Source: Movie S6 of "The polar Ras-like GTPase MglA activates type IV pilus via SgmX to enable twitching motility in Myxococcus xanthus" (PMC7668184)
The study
M. xanthus has two motility systems, A-motility (gliding, driven by the Agl-Glt complex) and S-motility (twitching, driven by type IV pili at the cell pole). The authors study how the small GTPase MglA and its partners relate to type IV pilus activity, using genetics, motility assays and microscopy.

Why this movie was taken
It films strain RM55 (ΔBAR mimA), which lacks mglB, mglA and romR (ΔBAR) and carries an extra mutation, mimA, obtained in a genetic screen. A companion movie films the ΔBAR parent in the same way. Cells are on a hard agar surface, where both motility systems can be detected. Single panel, phase contrast, no fluorescent marker; cells appear as dark rods on a grey background. One image per min for 3 h; the printed clock runs from 0 to 179 min. The legend gives the scale bar as 3 µm, but this may be too small given the apparent cell lengths.

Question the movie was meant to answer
How do cells of this strain behave on hard agar over 3 h, individually and collectively?

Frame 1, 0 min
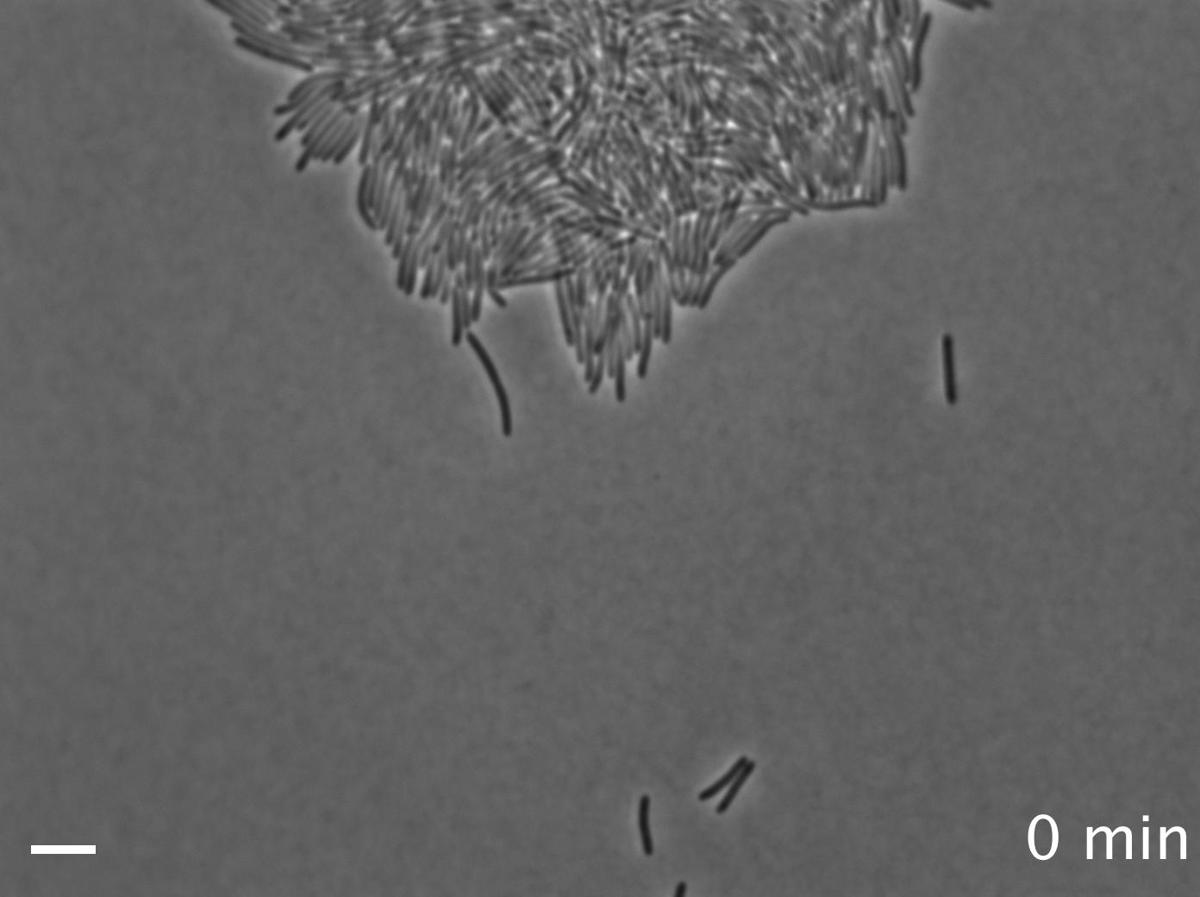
Myxococcus xanthus is a rod-shaped bacterium that crawls over surfaces using two machines. Agl-Glt complexes grip the substrate along the cell body and drive gliding, while type IV pili at the leading pole extend, attach and retract to pull the cell forward. In wild type, other work shows that MglA-GTP at the leading pole switches on both systems. RomR helps bring MglA there and load it with GTP, and MglB stimulates GTP hydrolysis at the lagging pole, which keeps the cell polarised. RM55 lacks all three proteins. Because Agl-Glt assembly needs MglA, gliding is expected to be lost, so any active movement would more likely come from pili. The movie asks what the mimA mutation allows such cells to do.

At the start, most cells are packed into a dense group, aligned side by side in local patches. Along the margin many rods point outward, in blunt tongues one to a few cells deep. Such alignment could reflect movement, but growth and crowding can produce it too. Only a few cells lie alone on the agar, including a close pair, perhaps recent sisters. One long, curved cell near the margin may be close to division. A single frame cannot yet show whether any are moving.

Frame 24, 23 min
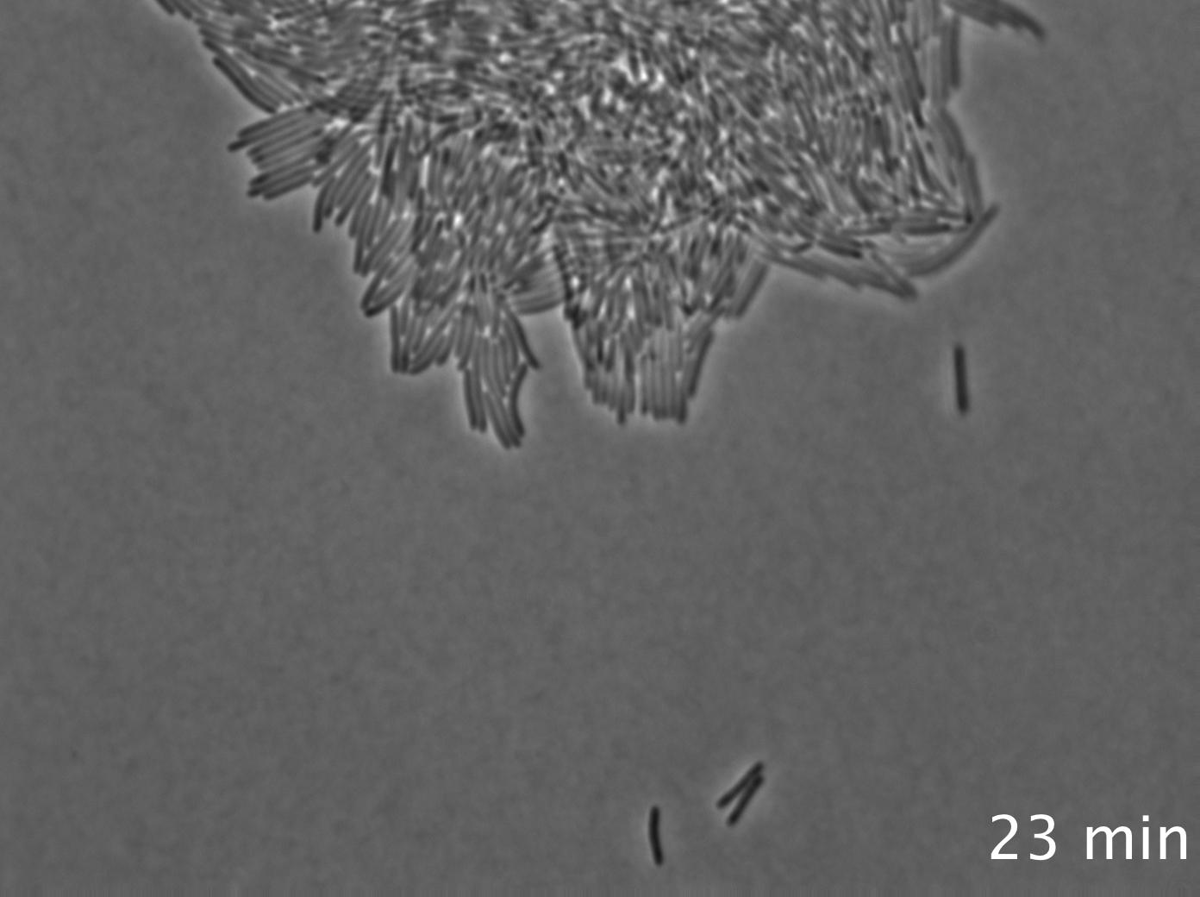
The grouped cells are moving, while the isolated cells are not. Several cells at the margin reached the long curved cell within about 8 min, slid along its flanks and had lined up beside it by about 19 min. The curved cell's outer tip hardly advanced, so the group came to it. Over 23 min this tongue gained more than a cell length, too much for growth alone, since M. xanthus takes hours to double. Cells also filled in the neighbouring tongue and fanned out from the opposite corner of the group.

The lone cell and the close pair shift only slightly and together, as stage drift would produce. This contact dependence fits S-motility: in other work, pili bind exopolysaccharide on neighbouring cells, and retraction pulls cells together. Pili are therefore the probable motor despite the missing MglA, although pressure from the crowded mass could help push the margin out. Neither pili nor the ΔBAR parent is visible here, so mimA's contribution remains untested.

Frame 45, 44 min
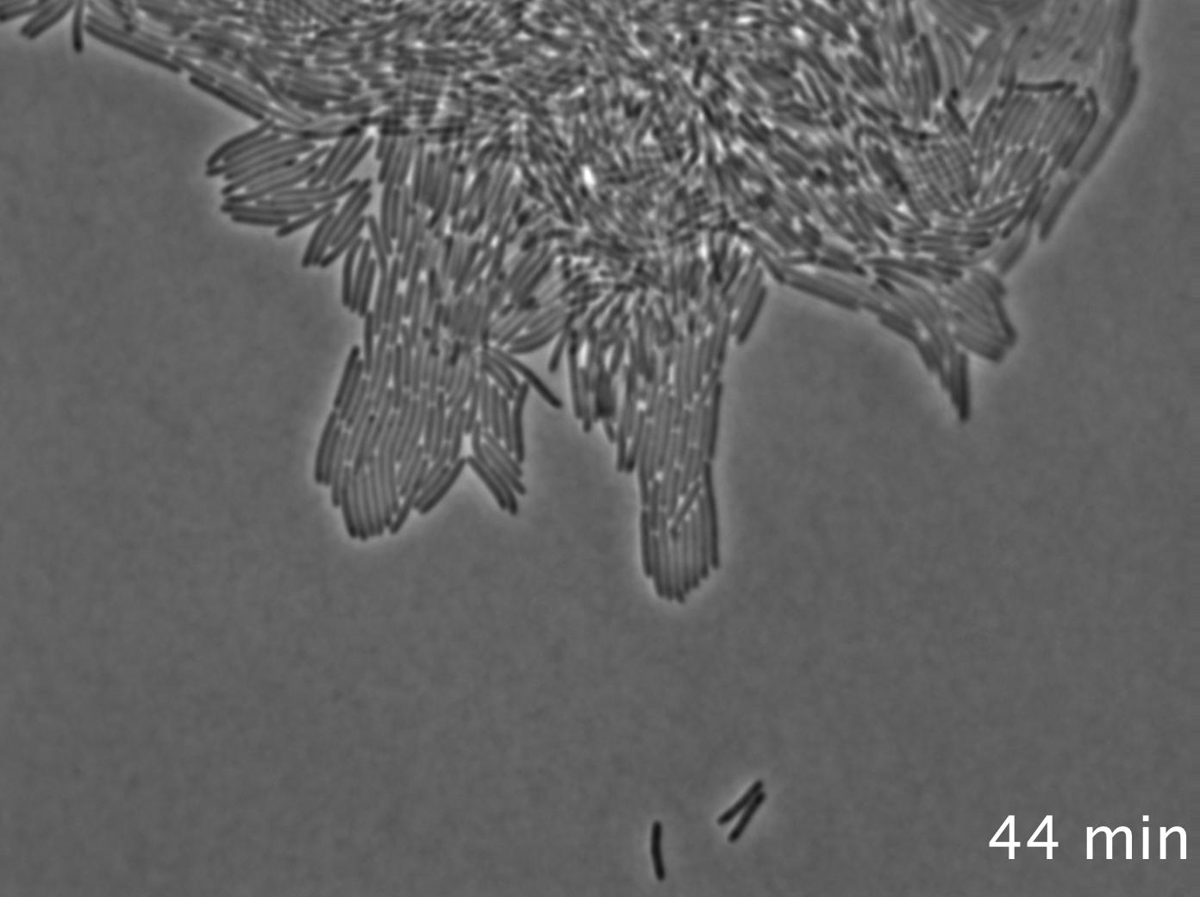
The cells are now streaming outward in cohesive files, each sliding along its long axis with neighbours alongside. The middle tongue's front gained roughly two and a half cell lengths in 21 min, beyond the small drift, and narrowed into a parallel column as cells on one flank lagged. Beside it, a broad raft overtook the cells around the curved cell, which advanced much less. A gap opened at this raft's base as cells moved away, so pressure from behind is a less satisfying explanation than active movement, though it may still contribute.

The lone cell nearest the group stayed put until marginal cells touched it at about 34 min. By 44 min others had lined up behind it, again with the group doing the approaching. The distant cells still show only drift. This strengthens the case for contact-dependent S-motility, probably pili retracting against shared exopolysaccharide, without the MglA that normally activates them.

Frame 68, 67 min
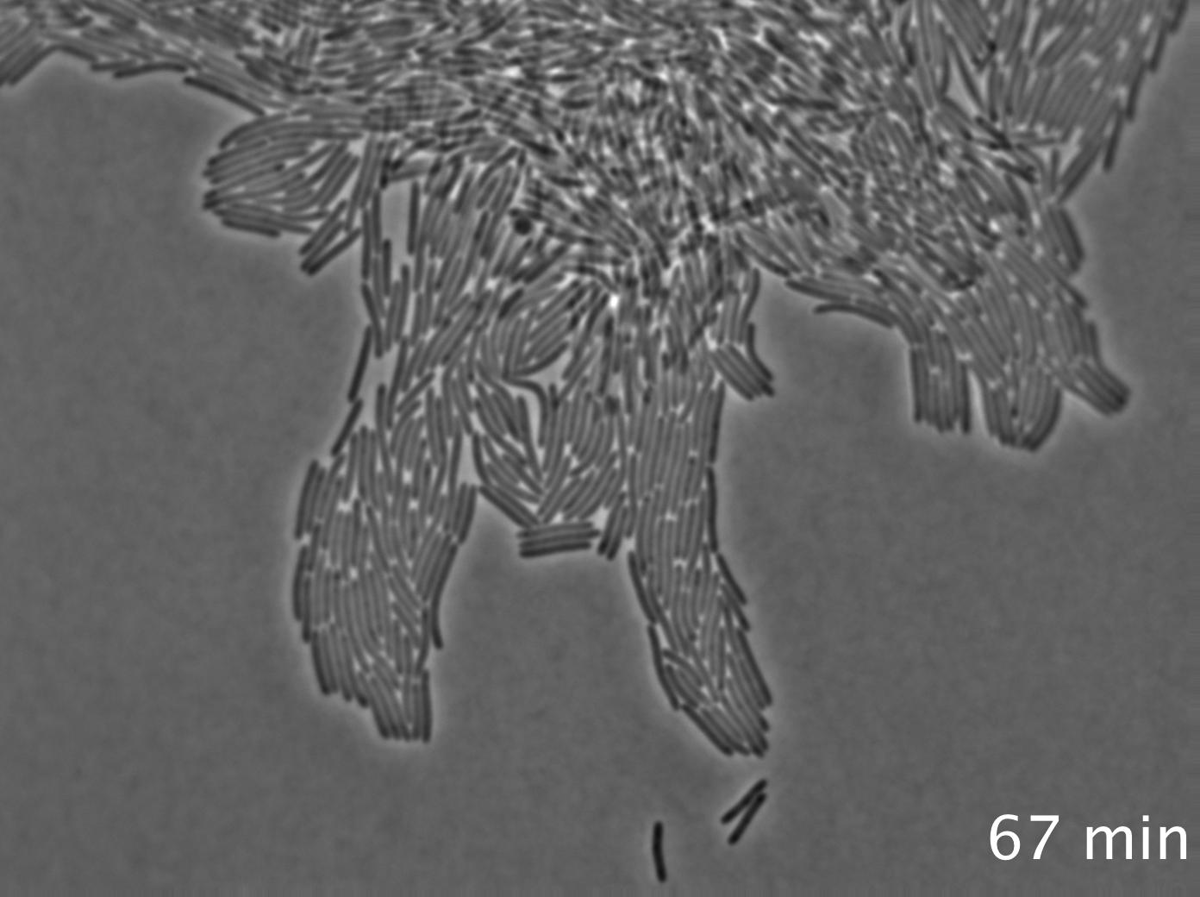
The cells keep streaming out as cohesive files, and the pattern increasingly looks pulled rather than pushed. The raft beside the curved cell advanced steadily by about three and a half cell lengths in 23 min, while its base thinned into separated files with bare agar between them. Pressure from the mass would transmit poorly across such gaps, so the cells probably generate force themselves.

Cells flanking the middle tongue caught up and spread toward the almost stationary group around the curved cell. From about 59 min some at this front turned sideways, and by 67 min a few lay crosswise, bridging the two groups. Pili binding neighbours' exopolysaccharide could turn cells this way, though crowding could too.

The middle tongue has bent toward the close pair, and its tip is now about half a cell length away. Attraction through pili is possible, but the heading may be chance. The pair and the distant lone cell remain still, as contact dependence predicts. Yet the single cell reached at about 34 min has apparently kept its place although aligned neighbours now lie along it, so contact alone may not set a cell moving.

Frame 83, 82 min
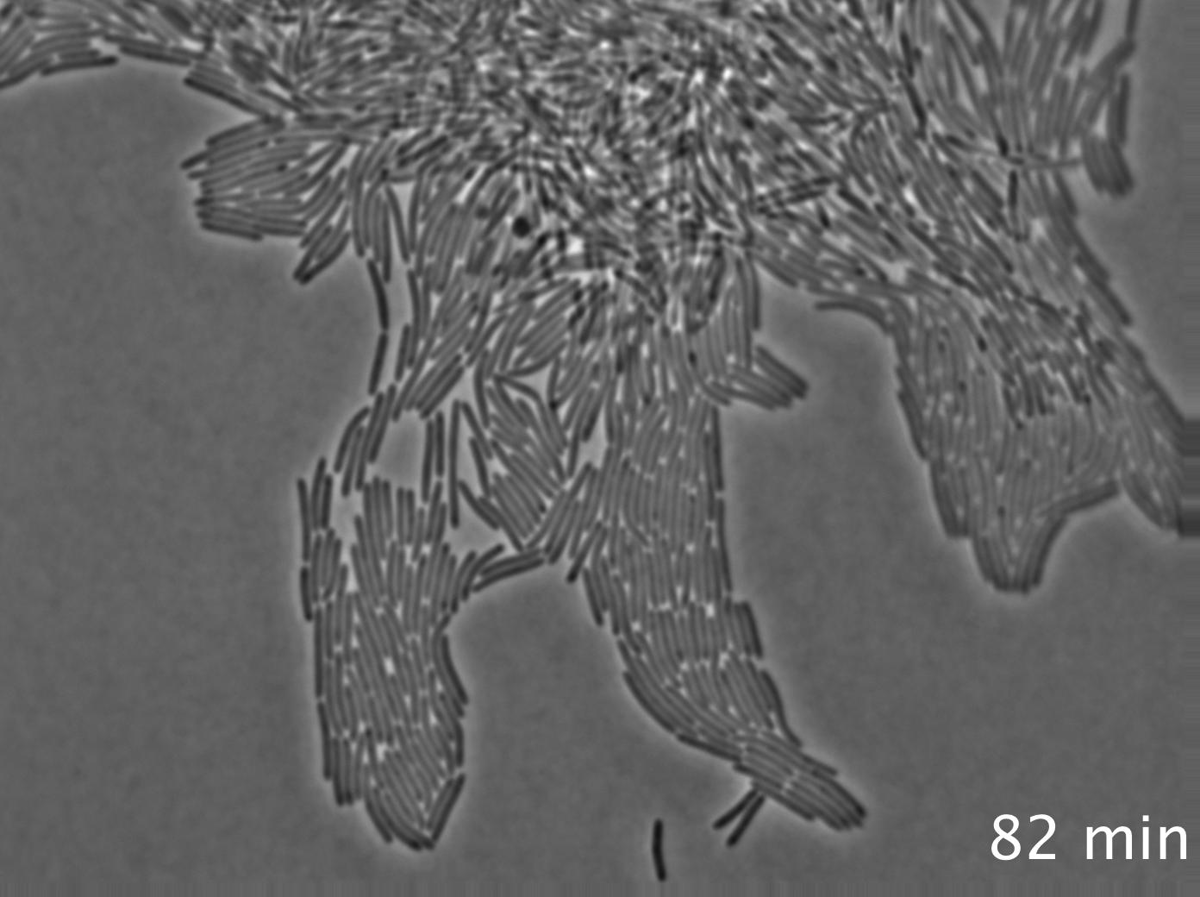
The cells keep sliding in cohesive groups, and contact again looks necessary but not sufficient for movement. The middle tongue's tip touched the close pair at about 70 min, then swept past one end, gaining about two cell lengths overall while the pair hardly moved. Twelve minutes of contact neither carried the pair along nor set them gliding. They may have inactive pili or poor contact for pulling, and the tongue's onward bend suggests it was not simply reeling them in.

The raft by the curved cell also advanced nearly two cell lengths while bare agar opened behind it, leaving only a few linking cells. This further favours active force within the raft, probably pilus retraction, over pushing from the mass. Crosswise cells turned toward its flank and some joined it by about 74 min, while others now form a new bridge. Elsewhere, neighbouring blunt fronts merged into one broad, advancing sheet.

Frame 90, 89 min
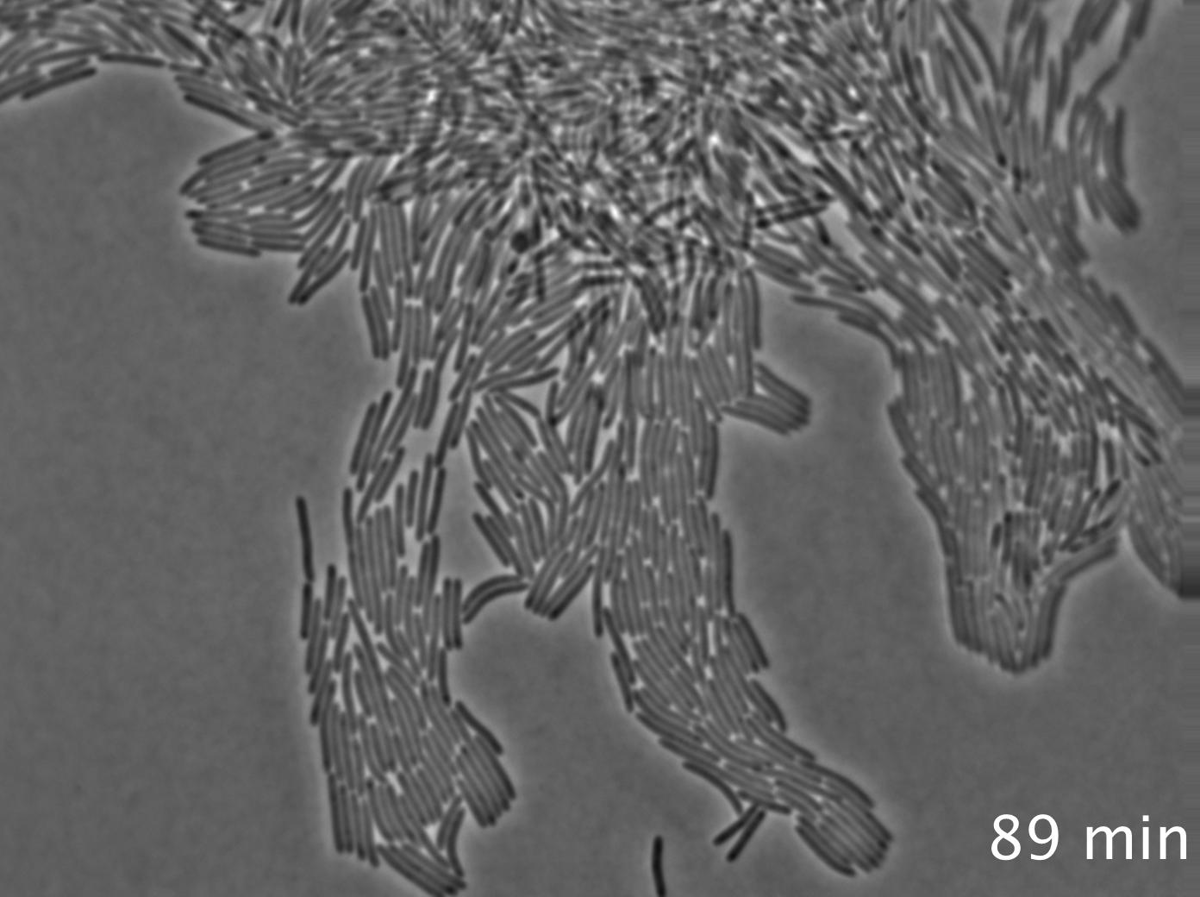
The cells are still sliding in cohesive groups, but each stream now moves at its own pace and its cells do not all keep the same heading. The broad sheet led, gaining a little over one cell length beyond drift in 7 min. The middle tongue and the raft by the curved cell gained only about half a cell length each. Cells on the raft's inner flank swung outward and by 88–89 min formed a side lobe separated from the tip by a notch. The group probably splits when nearby cells pull in slightly different directions.

Followers from the mass moved into the raft's thinned base, partly refilling the gap I described. Pulling by the raft or their own pilus activity could explain this. A few cells on the raft's outer edge dropped behind and barely moved, so cells that had travelled with a group can stall, perhaps for lack of side-by-side neighbours. The close pair stays in place despite touching the tongue, as does the lone cell.

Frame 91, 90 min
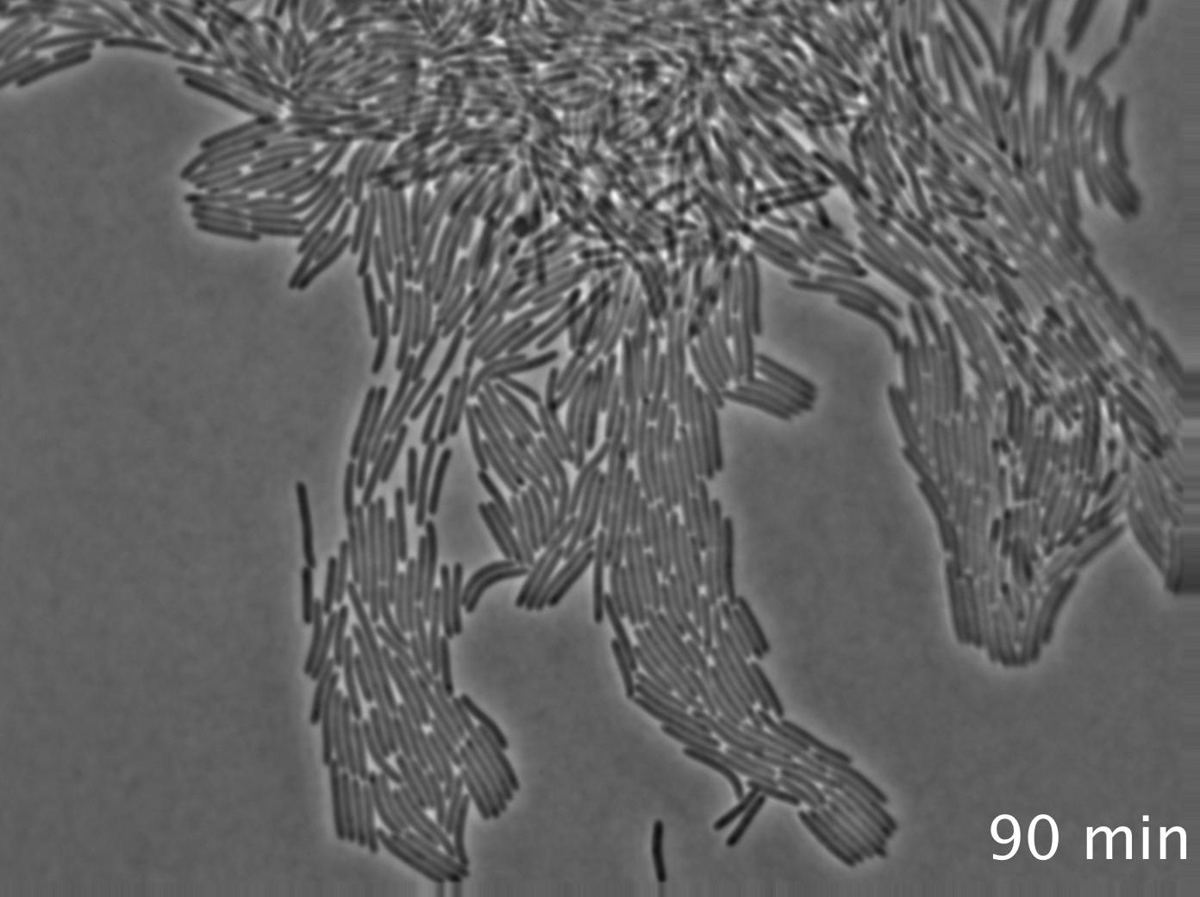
The cells keep creeping outward, but over one minute their motion is slight and uneven. The broad sheet's front and the raft's side lobe each gained about a seventh of a cell length and the middle tongue's tip about a tenth, while the raft's main tip gained almost nothing. A small bundle of five or so cells on the flank of the middle tongue, near its base, edged outward by less than a tenth, sideways to the column beside it. The bundle's own heading suggests aligned neighbours can move as a unit independently of the main stream, probably through pili, though pressure from the crowded base could also squeeze it out.

The lone cell, the close pair and the stalled cells beside the raft shift only with the stage, so those stragglers remain stalled. Other work describes S-motility as stick-slip, with exopolysaccharide acting as both glue and lubricant (PMC4731782), so cells this slow are probably limited by intermittent or opposing pulls and by adhesion to neighbours.

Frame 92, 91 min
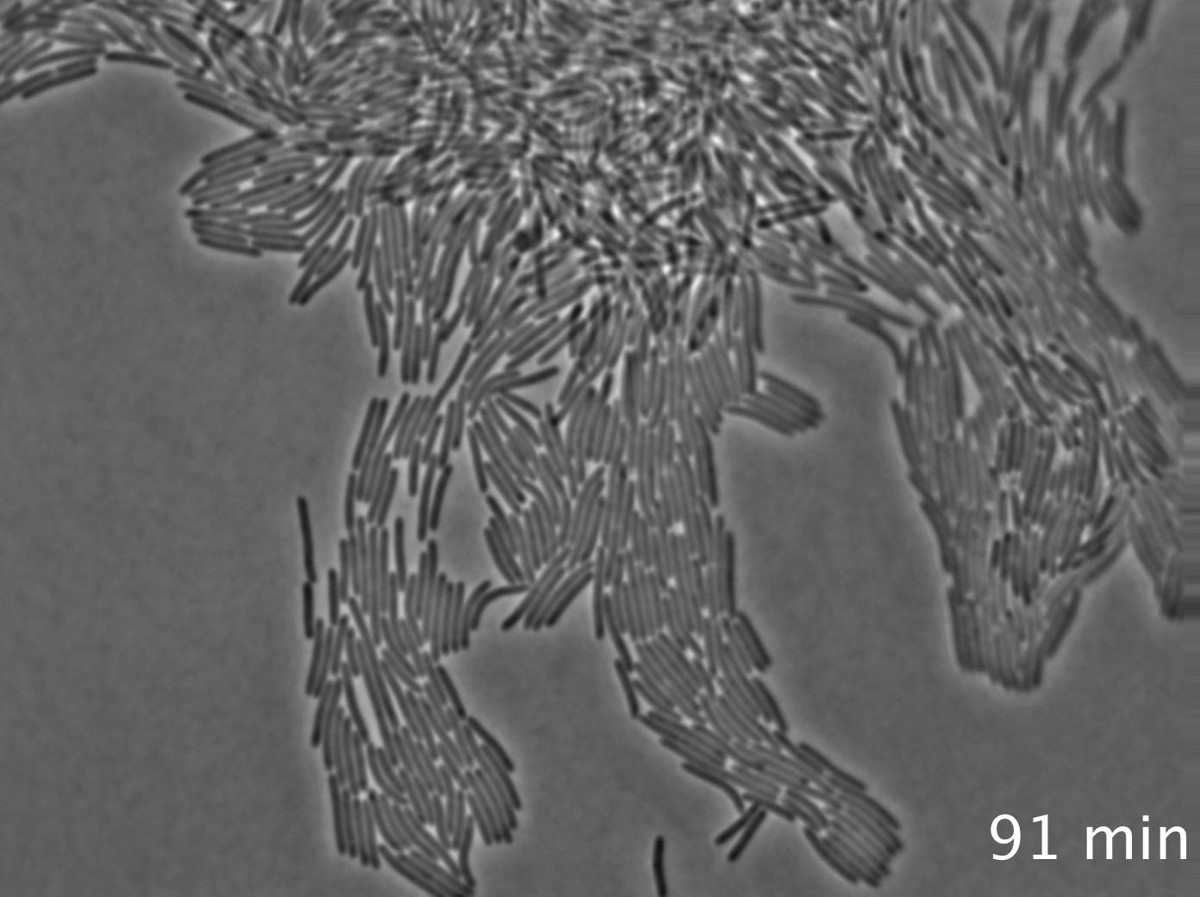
The groups are loosening in places, because neighbouring cells slide by different amounts in the same minute. Beyond a drift of about a fifth of a cell length, the middle tongue's tip, the broad sheet's front and the raft's side lobe each gained only about a tenth to a sixth of a cell length. The bundle on the middle tongue's flank gained about as much, more than in the minute before, and its cells stayed side by side.

At the raft's base, cells drew apart end to end, leaving a strip of bare agar across several files, although oblique cells still link it to the mass. Lengthwise slits also opened inside the raft and the sheet. Uniform pushing from behind should close such gaps, so this favours cells generating their own, poorly synchronised force, probably by pilus retraction. On the raft's inner flank, about half a dozen cells now lie in register and touch the crosswise cells, so cohesion is being regained there while it is lost nearby. The lone cell, close pair and stragglers stay put.

